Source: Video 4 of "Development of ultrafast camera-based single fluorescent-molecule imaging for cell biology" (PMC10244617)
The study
The authors build a very fast intensified CMOS camera for imaging single fluorescent molecules, and test it by tracking lipids and receptors in the plasma membrane of living human epithelial T24 cells at 37°C.

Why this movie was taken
It is part of the test of the camera on a transmembrane protein, the transferrin receptor (TfR). TfR is labelled by bound transferrin carrying the dye Cy3 (on average 0.2 dye per transferrin, so a labelled one usually carries a single dye). Left: apical (upper) plasma membrane of an intact cell. Right: apical plasma membrane that has been depleted of actin and has blebbed. Grey spots are fluorescence; cellular autofluorescence also adds signal. The lines are computed tracks; their colours are assigned by the authors and do not denote different dyes. Oblique-angle laser illumination, 6 kHz (one image every 0.167 ms). Left lasts 600 images (100 ms), right 180 images (30 ms). Replay is slowed 167 times. The file opens with a title card. No clock is printed. Scale bars 500 nm.

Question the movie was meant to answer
How does a single TfR molecule move in the intact membrane and in the actin-depleted blebbed membrane?

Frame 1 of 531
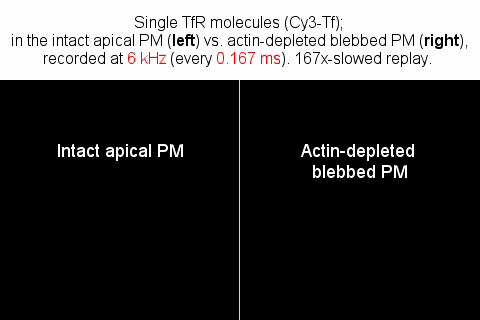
The system is the transferrin receptor at work in the plasma membrane of a living human epithelial cell. TfR is a dimeric transmembrane protein that binds iron-carrying transferrin outside the cell and is normally gathered into clathrin-coated pits, which carry the iron inside. Between binding and capture, it must travel through the membrane by thermal diffusion. Its cytoplasmic domains project into the cell, where a meshwork of actin filaments lies against the inner membrane surface. Work on other membrane proteins and lipids suggests that this mesh, with transmembrane proteins anchored along it, divides the membrane into compartments: molecules diffuse freely inside one and occasionally hop to the next.

The experiment tests that idea by comparing intact apical membrane with blebbed membrane, where actin has been depleted. If actin-based barriers hold TfR back, the intact membrane should show local confinement broken by rare hops, and the bleb should show wider, simpler wandering. Sampling every 0.167 ms matters because slower imaging would blur movement within a compartment. Cy3 on bound transferrin reports the receptor's position, provided the ligand stays attached.

The frame is only the title card naming the two membranes; no receptor is visible yet, so their behaviour is still unknown.

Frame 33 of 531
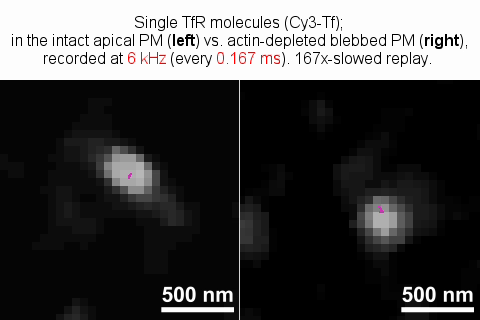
One labelled TfR has now begun its thermal walk in each membrane, and neither has yet travelled far enough to meet or reveal a barrier. Each bright Cy3 spot is probably a single transferrin bound to one receptor. Its width of a few hundred nanometres is set by optical blur, while the receptor itself is only nanometres across, so the elongated spot in the intact membrane need not mean a stretched cluster. The fainter patches nearby are probably autofluorescence or noise.

Both tracks span only about 50 nm, in the intact membrane and the bleb alike. Such similarity is what the compartment model predicts at first: actin-linked fences matter only once a molecule reaches them, and in earlier work on T24 cells compartments were about 100 nm across. But so few steps, blurred by localisation error, cannot separate confined from free diffusion. The test is whether the intact-membrane receptor keeps retracing its ground while the bleb receptor spreads.

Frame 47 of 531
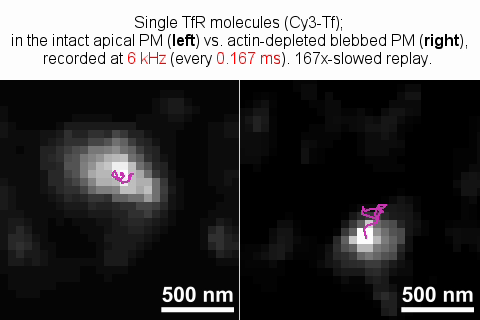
The two receptors are starting to behave differently: TfR in the actin-depleted bleb is spreading over more membrane, while TfR in the intact membrane has drifted a short way and then curled back on itself. Over what I estimate to be about 3 ms, the intact-membrane track has come to span roughly 150 by 80 nm, its later steps looping beside ground it has just covered. That fits a molecule turned back by actin-linked barriers, but an unconfined random walk also doubles back by chance.

The bleb receptor first criss-crossed a patch of about 170 nm, then moved about 100 nm away within the last fraction of a millisecond. With little actin mesh, such looping is probably chance retracing rather than confinement, and the excursion is not evidence of a hop. Its Cy3 signal nearly faded midway and then recovered, so the dye had not bleached, but those dim positions are less certain. Longer tracks are needed to separate barriers from chance.

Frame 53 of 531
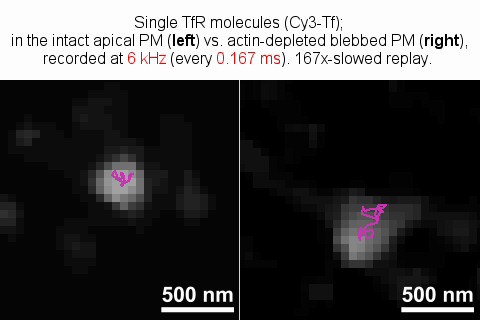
Over roughly another millisecond, TfR in the intact membrane stays on ground it has already covered: its track still spans about 150 nm and has widened only from about 85 to 115 nm across. Repeated return to one small patch is what actin-linked fences would produce, so this slightly strengthens the case for confinement. The Cy3 spot, elongated earlier, became compact within a fraction of a millisecond, which supports reading that stretch as photon noise or passing background rather than a receptor cluster.

The bleb receptor has not gone back to its first patch, nor moved much farther on. It loops within about 100 nm of membrane at the place it had just reached, so its total track, about 200 by 245 nm, has hardly grown. With actin depleted, such lingering is probably chance in a random walk, and it warns that brief lingering in the intact membrane could be chance too.

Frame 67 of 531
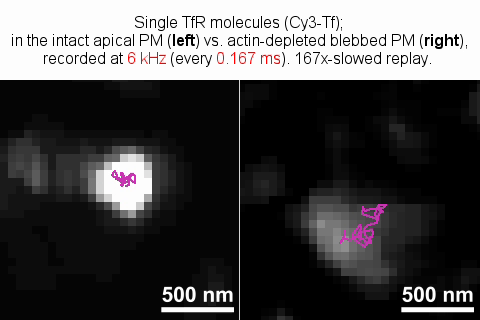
Depleting actin now appears to free TfR to reach new membrane, while the receptor in the intact membrane keeps returning to the same small patch. Over nearly 3 ms, the intact-membrane receptor made a loop at one edge of its range and came back toward the middle, so its track grew only from about 150 to 165 nm long and remained about 110 nm across. Repeated turning back near the edge is what actin-linked fences would cause, and the patch is near the roughly 100 nm compartments reported in T24 cells, given localisation error.

The bleb receptor first kept looping through its second patch, then moved some 85 nm beyond it in under a millisecond, bringing its track to about 325 by 300 nm. Its Cy3 spot was dim and smeared during that last move, so the exact path is uncertain. The intact-membrane spot's brightening follows repeated flicker, so probably reflects photon and intensifier noise, not a second receptor.

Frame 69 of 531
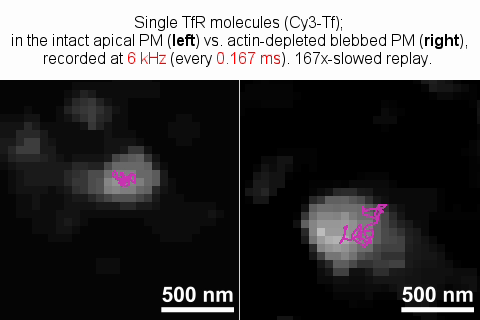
In about 0.4 ms, only two movie frames, neither receptor reaches new ground, so the contrast between the membranes stands but is not strengthened. TfR in the intact membrane adds its latest short steps inside the densely retraced middle of its patch, and the track still spans about 165 by 110 nm. This is compatible with actin-linked confinement, but so few steps cannot test it.

TfR in the bleb makes a short back-and-forth of some tens of nanometres near the far end of its recent move, leaving the total range at about 325 by 300 nm. With actin depleted, this is probably an ordinary random reversal. Its Cy3 image remains broad and uneven, so the small steps are uncertain.

The intact-membrane Cy3 spot falls steadily from its bright peak to a dim, still-present spot. So brief a rise supports photon and intensifier noise over a second receptor, and the dye has not bleached.

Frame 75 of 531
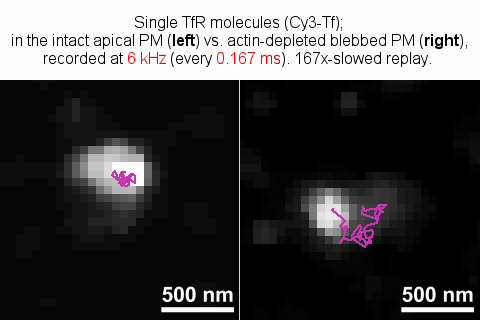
TfR in the actin-depleted bleb sets off into fresh membrane again, while TfR in the intact membrane stays where it was. Over about 1.2 ms, the bleb receptor moves steadily out of its last position in short steps, gaining several tens of nanometres, and then covers roughly 100 nm within a single movie frame (0.2 ms, which may hold two camera steps). This widens its range to about 380 by 300 nm. Its Cy3 spot is now more compact and has shifted with the track, so this move is better supported than the previous one. A large displacement among small ones is expected of a random walk with few barriers, though localisation error probably lengthens it, and it need not be a hop across a fence.

TfR in the intact membrane adds no new ground, still holding to about 165 by 110 nm, as actin-linked confinement predicts. Its Cy3 signal stays dim and then brightens strongly. The brighter, broader spot probably reflects photon and intensifier noise or overlapping background, though a brief second emitter nearby cannot be excluded.

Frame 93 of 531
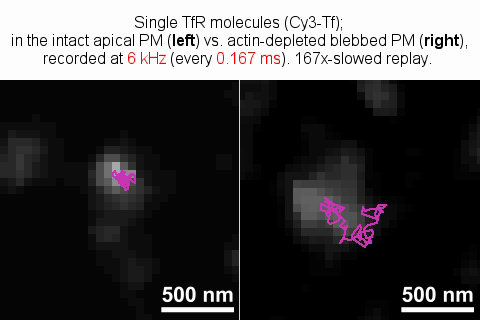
TfR in the intact membrane fills in its patch rather than leaving it, while TfR in the actin-depleted bleb reaches new membrane and then lingers there. Over about 3.6 ms, the intact-membrane receptor strays about 25 nm past one edge early on, returns, and retraces the interior so densely that its steps merge; its range is now about 165 by 145 nm. This is how a molecule diffusing inside an actin-fenced compartment should behave. Tethering or capture in a clathrin-coated pit could also hold it, and a later hop to an adjoining patch would favour fences.

The bleb receptor moves about 80 nm farther in the first half, then loops within a third patch, bringing its range to about 460 by 340 nm. Its Cy3 spot nearly fades and recovers, so the dye survives but some positions are uncertain. These clusters joined by longer moves resemble hops, yet free random walks make them too.

The intact-membrane spot's repeated brightening and dimming further favours noise over a second emitter.

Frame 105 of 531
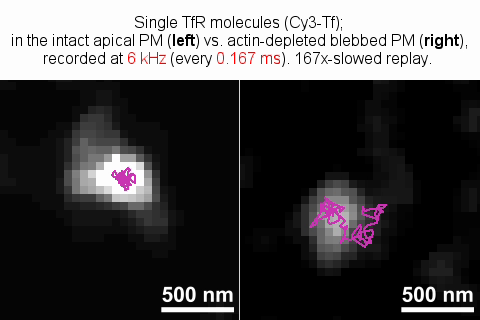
TfR in the intact membrane is still held to its patch, while TfR in the actin-depleted bleb makes a wide excursion and returns. Over about 2.4 ms, the intact-membrane receptor strays some 20 nm past one edge early on, when its Cy3 spot shifts the same way, and then rejoins the retraced interior. Its range is now about 165 by 165 nm. An edge that can be overstepped slightly but not escaped fits actin-linked fences blurred by localisation error, though tethering or coated-pit capture could still explain it.

The bleb receptor runs well over 100 nm across its third patch and about 70 nm beyond it, then comes back within roughly a millisecond, widening its range to about 530 by 350 nm. Its spot moves out and back with the track, although faintly, so the excursion is probably real. So easy a return suggests no strong barrier there, and shows that free diffusion also revisits old ground.

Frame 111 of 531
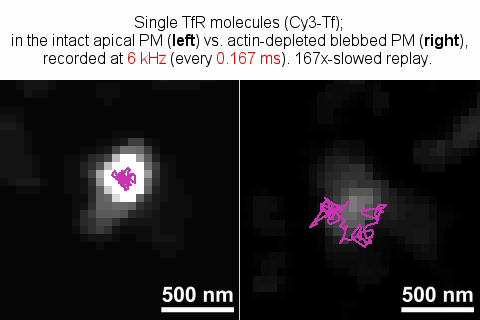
TfR in the intact membrane spends another millisecond or so inside the patch it already occupied, while TfR in the actin-depleted bleb works back over its third patch and begins to leave it. The intact-membrane receptor's track still spans about 165 by 165 nm and gains no visible new edge. Having been followed for 16 ms, it has had time to meet the same limits repeatedly, which makes chance lingering less likely. It still does not tell actin-linked fences apart from a tether or a coated pit.

The bleb receptor first adds short steps that make its third patch denser, then moves some 40 nm out of one side, into membrane between this patch and ground it covered earlier. Its Cy3 spot, though dim and broad, shifts the same way, so the direction is probably real and the distance uncertain. Its overall range stays near 530 by 350 nm. Leaving by a different side from its last excursion suits a random walk without strong fences, but one exit cannot prove that.

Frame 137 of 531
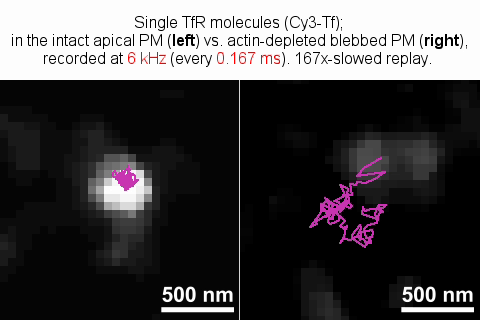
TfR in the actin-depleted bleb breaks into new membrane during the last part of this roughly 5 ms interval, while TfR in the intact membrane keeps returning to its patch. The bleb receptor lingers near its third patch, edges out on one side, then runs quickly beyond it, so its range grows from about 530 by 350 to 530 by 630 nm. Its Cy3 signal appears in the new area too, supporting the net move. The last back-and-forth moves, about 200 nm each within a single 0.2 ms movie frame, would be implausibly long for membrane diffusion. The signal is dim and divided between two patches, so noise or a nearby emitter probably inflates them.

The intact-membrane receptor makes two brief excursions of some 20 nm early on, then retraces its interior; its range is about 190 by 185 nm. Return after each excursion still fits actin-linked fences, but the edge is softened by localisation error, and with no hop seen a tether or coated pit remains possible.

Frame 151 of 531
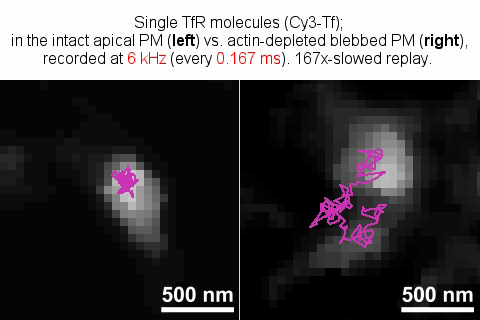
TfR in the actin-depleted bleb settles into the membrane it has just reached, while TfR in the intact membrane works one side of its patch without a clear escape. Over about 2.8 ms, the bleb receptor replaces its long, doubtful leaps with shorter steps looping through a fourth patch of about 180 by 190 nm. Its range grows only to about 530 by 680 nm. Its Cy3 signal fades, then returns as one strong spot beside that patch. This makes the earlier net move more credible, though not those individual 200 nm steps. Such lingering without much actin again shows that random walks make clusters too.

The intact-membrane receptor pushes about 20 nm past one edge early on, retraces its interior, then steps some 25 nm farther on the same side; its range is about 185 by 220 nm. Its Cy3 spot lies on average some 60 nm toward that side compared with the previous few milliseconds, so the receptor is probably spending most of its time near that edge. The final step itself could be localisation error, as the Cy3 image is elongated that way, or the receptor testing an actin-linked fence. Only continued occupation beyond the edge would suggest a hop.

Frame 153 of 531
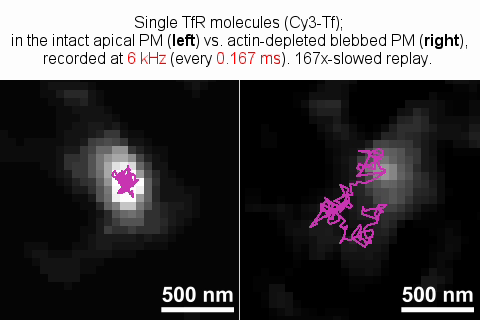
TfR in the intact membrane does not follow its late step past the edge with any farther advance, so that step looks more like localisation error or a brief touch of the boundary than a hop. Over these two movie frames, about 0.4 ms, its Cy3 signal brightens strongly, lies briefly toward that edge, then becomes centred on the retraced patch. The track's range stays near 185 by 220 nm. Re-centring fits actin-linked confinement, but a tether or coated pit would do the same, and so few steps add little.

TfR in the actin-depleted bleb adds only short steps within its fourth patch, toward the side where it entered, and its range stays near 530 by 680 nm. Its Cy3 spot dims somewhat but remains beside the patch, so the dye has not bleached and the receptor's arrival there still holds.

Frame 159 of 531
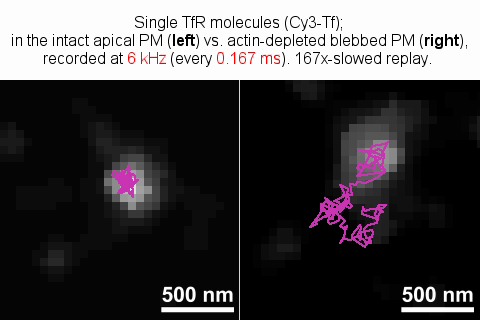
TfR in the intact membrane goes back to the side of its patch it had just probed, but still does not get past it. Over about 1.2 ms its Cy3 spot lies mostly some tens of nanometres toward that edge, leaning and stretching that way midway before becoming compact, while the track gains almost no new ground and its range stays near 185 by 220 nm. Repeated contact with a limit that holds fits an actin-linked fence, though a receptor moving on a tether or in a coated pit could do the same.

TfR in the actin-depleted bleb moves some 55 nm beyond its fourth patch about halfway through, then returns and retraces the interior. Its range grows to about 540 by 730 nm. The Cy3 spot shifts outward and back with the track, so the excursion is probably real, although its exact reach is uncertain. Such an out-and-back is ordinary for a random walk, and shows that a single return does not reveal a barrier.

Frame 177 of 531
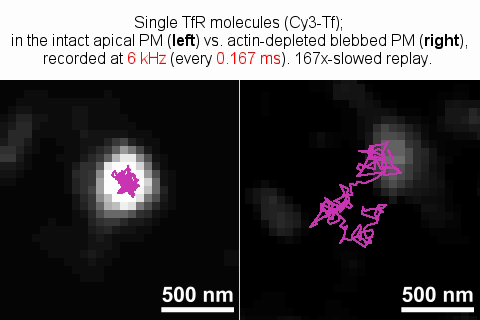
TfR in the actin-depleted bleb pushes out through another side of its fourth patch, while TfR in the intact membrane works along one corner of its patch and then comes back to the middle. Over about 3.6 ms, the bleb receptor first loops inside the patch, then in the second half steps some 80 nm beyond it and turns back, so its range grows to about 640 by 730 nm. Its Cy3 signal, though dim, shifts to that side and remains there, supporting the outward move. Exits in different directions suit diffusion with few barriers.

The intact-membrane receptor gains perhaps 10 to 15 nm along that corner, within likely localisation error, and its range stays near 195 by 225 nm. Its Cy3 image stretches, dims and splits, lying on average some 60 nm toward the same corner, then returns as a bright compact spot centred on the patch. The agreement between signal and new steps suggests the receptor was near its limit there, although the split images make single positions unreliable. Sustained confinement still fits actin-linked fences, but also a tether or coated pit.

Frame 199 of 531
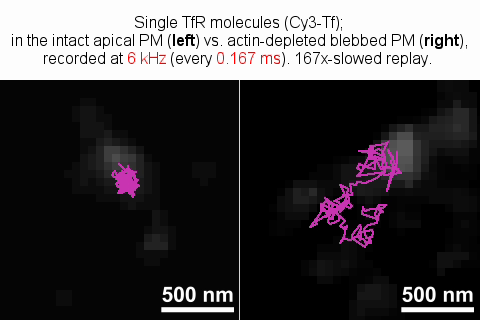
TfR in the intact membrane stays in the patch it has held for more than 33 ms, while the receptor in the actin-depleted bleb reaches the end of its record. Over about 4.4 ms, the intact-membrane receptor mostly retraces its interior. It then steps outward along one edge with its dim Cy3 signal displaced the same way, bringing the range to about 195 by 235 nm. That could be contact with an actin-linked fence or localisation error in weak light; without a stay beyond the edge, it is not a hop. Cy3 nearly disappears and recovers, so a dye survives, but after about 30 ms the signal averages little more than half its earlier level. The movie does not tell whether a second dye bleached or the receptor left the best illumination, and positions become less certain.

The bleb receptor makes its final moves within the first millisecond: some 100 nm beyond its fourth patch and straight back to that patch's outer side, where the last Cy3 spot lies. Cy3 almost vanishes at the far point and each leg is about 200 nm, so this outing is doubtful. Its later stillness is the end of the 30 ms recording, not arrest. Its track covers about 640 by 730 nm, more than three times the intact receptor's span over the same time, as expected if actin restrains TfR; one molecule in each membrane cannot prove it.

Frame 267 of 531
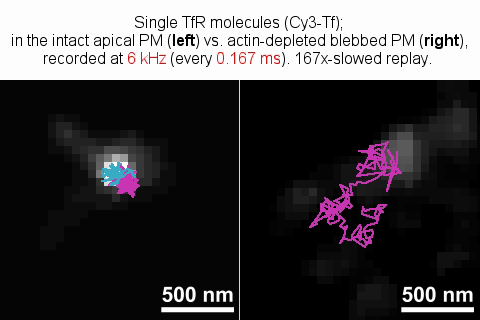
TfR in the intact membrane finally leaves its first patch and settles in membrane beside and partly overlapping it, the move expected when a receptor hops between actin-fenced compartments. After some 37 ms in the old patch, the authors' analysis starts a new segment about 4 ms into this 13.6 ms interval. For the next 3 ms or so the receptor still runs through the near side of the old patch, and only then moves onto fresh membrane beyond it. It spends the rest of the interval retracing an area of about 230 by 160 nm, crossing strip included, whose centre is some 80 to 90 nm from the first. The Cy3 spot shifts on average by about the same distance in the same direction, so the relocation does not rest on the authors' segmentation alone.

Renewed confinement beside the old patch makes a single fixed tether or coated pit less likely, although release and recapture remains possible. The last outward step before this interval was toward the same side, so it may have been contact with the boundary later crossed, though it had probed other sides too. Probably a brief gap in the actin mesh let the receptor through. The bleb recording has ended.

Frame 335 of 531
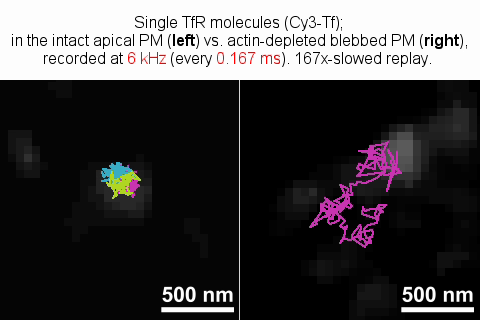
TfR in the intact membrane leaves its second patch, apparently hopping again, but into membrane that largely overlaps its first. For roughly the first 5 ms of this 13.6 ms interval it retraces the second patch. It then crosses the near edge and spends more than 8 ms filling a third area of about 230 by 190 nm, nearly four-fifths of which lies on the ground of the first patch. Its Cy3 spot shifts by some 90 nm the same way around the crossing and stays mostly on that side, supporting the net move.

Stay, cross and stay again is what actin-linked fences predict, and a second relocation makes one fixed tether or coated pit less likely still. The overlap suggests that the receptor has come back to its original compartment, with dim Cy3 widening the track, though a shift of the mesh is also possible. The authors' segmentation alone cannot decide.

After some 61 ms its whole range is only about 270 by 255 nm, still well below the bleb receptor's range in 30 ms, so hops add ground slowly.

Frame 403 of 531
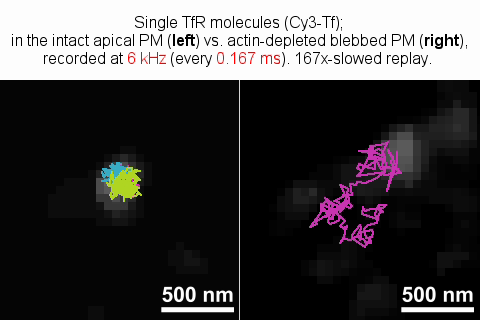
TfR in the intact membrane stays in its third area for the whole of this 13.6 ms interval, so it has now been held there for about 22 ms. In the first half it fills in the side where its first patch lay, and afterwards it adds only small edge steps. The area becomes about 240 by 240 nm, and its dense retracing now covers nearly all of the first patch, which was of similar size. This strengthens the case for a return to the original compartment over entry into a new one.

Reoccupying the same ground after a stay next door suggests that the boundaries, probably actin-linked fences, persist for tens of milliseconds while the receptor crosses and recrosses them. Repeated binding at one site could still mimic this. Cy3 brightens, stretches well beyond the track, nearly vanishes and recovers, so the dye survives, but localisation error probably enlarges the area.

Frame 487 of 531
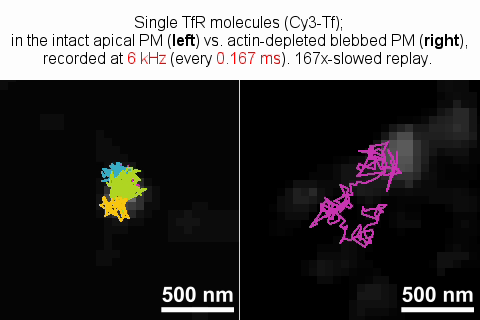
TfR in the intact membrane leaves its third area and begins to occupy membrane on the side opposite its second patch, apparently a further hop between actin-fenced compartments. For about the first 10 ms of this 17 ms interval it stays in the third area, first reaching slightly past the edge, then looping farther out and back on that side, and briefly on another. It then crosses and spends the last 6 ms or so filling an area of about 205 by 170 nm, centred some 175 nm from the third. These outings before departure fit repeated contact with a fence before a gap allows passage.

The evidence is weaker than for the first hop. Cy3 is near background level for most of the crossing and the stay after it, so long new steps are probably inflated by localisation error, and the recovered spot lies between the two areas rather than over the new one. A longer stay would strengthen the case. The receptor's total range is now about 325 by 410 nm, still below the bleb receptor's range in 30 ms.

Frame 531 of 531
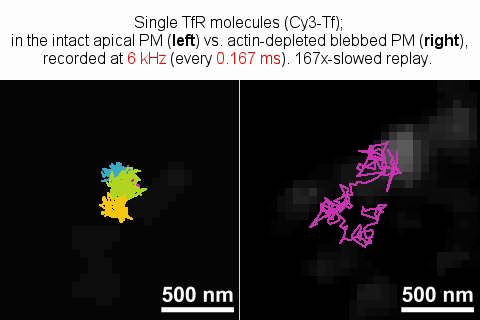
TfR in the intact membrane stays in the area it had just entered, so the move out of its third area now looks more like a real hop. Over this last 9 ms it retraces the new area densely, widening it to about 225 by 210 nm, for a stay of some 15 ms. About 1 ms in, Cy3 brightens over the area's far side, and the brighter frames of this interval place the spot on average some 160 nm from its mean position in the third area, on the side of the new one. This gives the support that was lacking during the crossing. The signal later fades to background, so the final steps and the small widening are doubtful; bleaching, blinking and transferrin loss cannot be told apart.

Over the whole record, TfR's repeated stay, cross and stay again fits hop diffusion between actin-fenced compartments, probably including one return. It covers only about 325 by 415 nm in 100 ms, against 640 by 730 nm in 30 ms for the bleb receptor. One molecule per membrane illustrates restraint by actin but does not prove it, and repeated binding remains possible.

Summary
TfR diffuses thermally in the plasma membrane, and its cytoplasmic domains can meet actin-linked barriers. The movie shows 500 frames for 600 images, so one frame is about 0.2 ms. Both tracks began alike, spanning about 50 nm, then diverged within a few milliseconds. By 30 ms the receptor in the actin-depleted bleb had covered about 640 by 730 nm, with clusters of steps joined by longer moves, before its record ended. Meanwhile the intact-membrane receptor kept retracing a patch of about 200 nm, dwelling for several milliseconds toward one side of it. It moved to an adjoining, partly overlapping patch at about 37 to 40 ms, came back over its original ground at about 52 ms, and crossed to the opposite side at about 85 ms, staying until Cy3 faded near 100 ms. Its signal fell to about half near 30 ms and kept falling, so the later areas are probably widened by localisation error. This fits hop diffusion between actin-fenced compartments, though repeated binding or tethering could produce similar stays.

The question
Partly answered. In the intact membrane, TfR appears to diffuse within a small area for roughly 15 to 37 ms and then hop to neighbouring ground; in other T24 molecules TfR compartments have a median of about 110 nm and residency of about 24 ms (PMC13310572), so these stays are of the expected order. In the actin-depleted bleb it wanders much farther with no lasting confinement. Before the first hop, the mean square displacement of the intact-membrane Cy3 spot is nearly flat, about 0.006 µm² at 1 ms and 0.010 µm² at 15 ms, whereas in the bleb it climbs from about 0.014 to 0.23 µm². A simulated free walk as fast as the bleb receptor's never stayed within the intact patch for 30 ms, so chance lingering at that speed is excluded, though simply slower diffusion is not. Frames 69, 137 and 199 show the contrast, and it was clear by frame 111 (about 165 by 165 against 530 by 350 nm), before the doubtful long steps in the bleb. Frames 267, 335, 487 and 531 show the successive stays; the Cy3 spot itself shifts with the first two moves, while the last crossing happened almost in the dark and is supported only by the brighter frames after it. With one molecule per membrane and segments set by the authors' analysis, the movie illustrates actin-dependent restraint without proving it.

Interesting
First, TfR seems to return to its original patch after about 15 ms next door; the third area eventually covers nearly nine-tenths of the first. Compartment boundaries may outlast several crossings, letting receptors revisit the same membrane. Confidence is moderate, because dim Cy3 widens the area. Stabilising actin with jasplakinolide while tracking many receptors and imaging actin would test this.

Second, the receptor made outward excursions toward the side it later crossed before the first hop, and again before the last. It may strike a fence repeatedly until a gap opens. Confidence is low, since these excursions approach localisation error and it also probed sides it did not then cross. A brighter, more stable label and comparison with simulated confined walks would help.

Third, TfR in the bleb still lingered in clusters. These may be chance, or residual actin or other membrane heterogeneity may slow it. I favour chance, with low to moderate confidence, and the approximately 200 nm late steps are probably inflated by noise. Many bleb tracks could be compared with simulated free diffusion, alongside actin staining and a lipid probe.

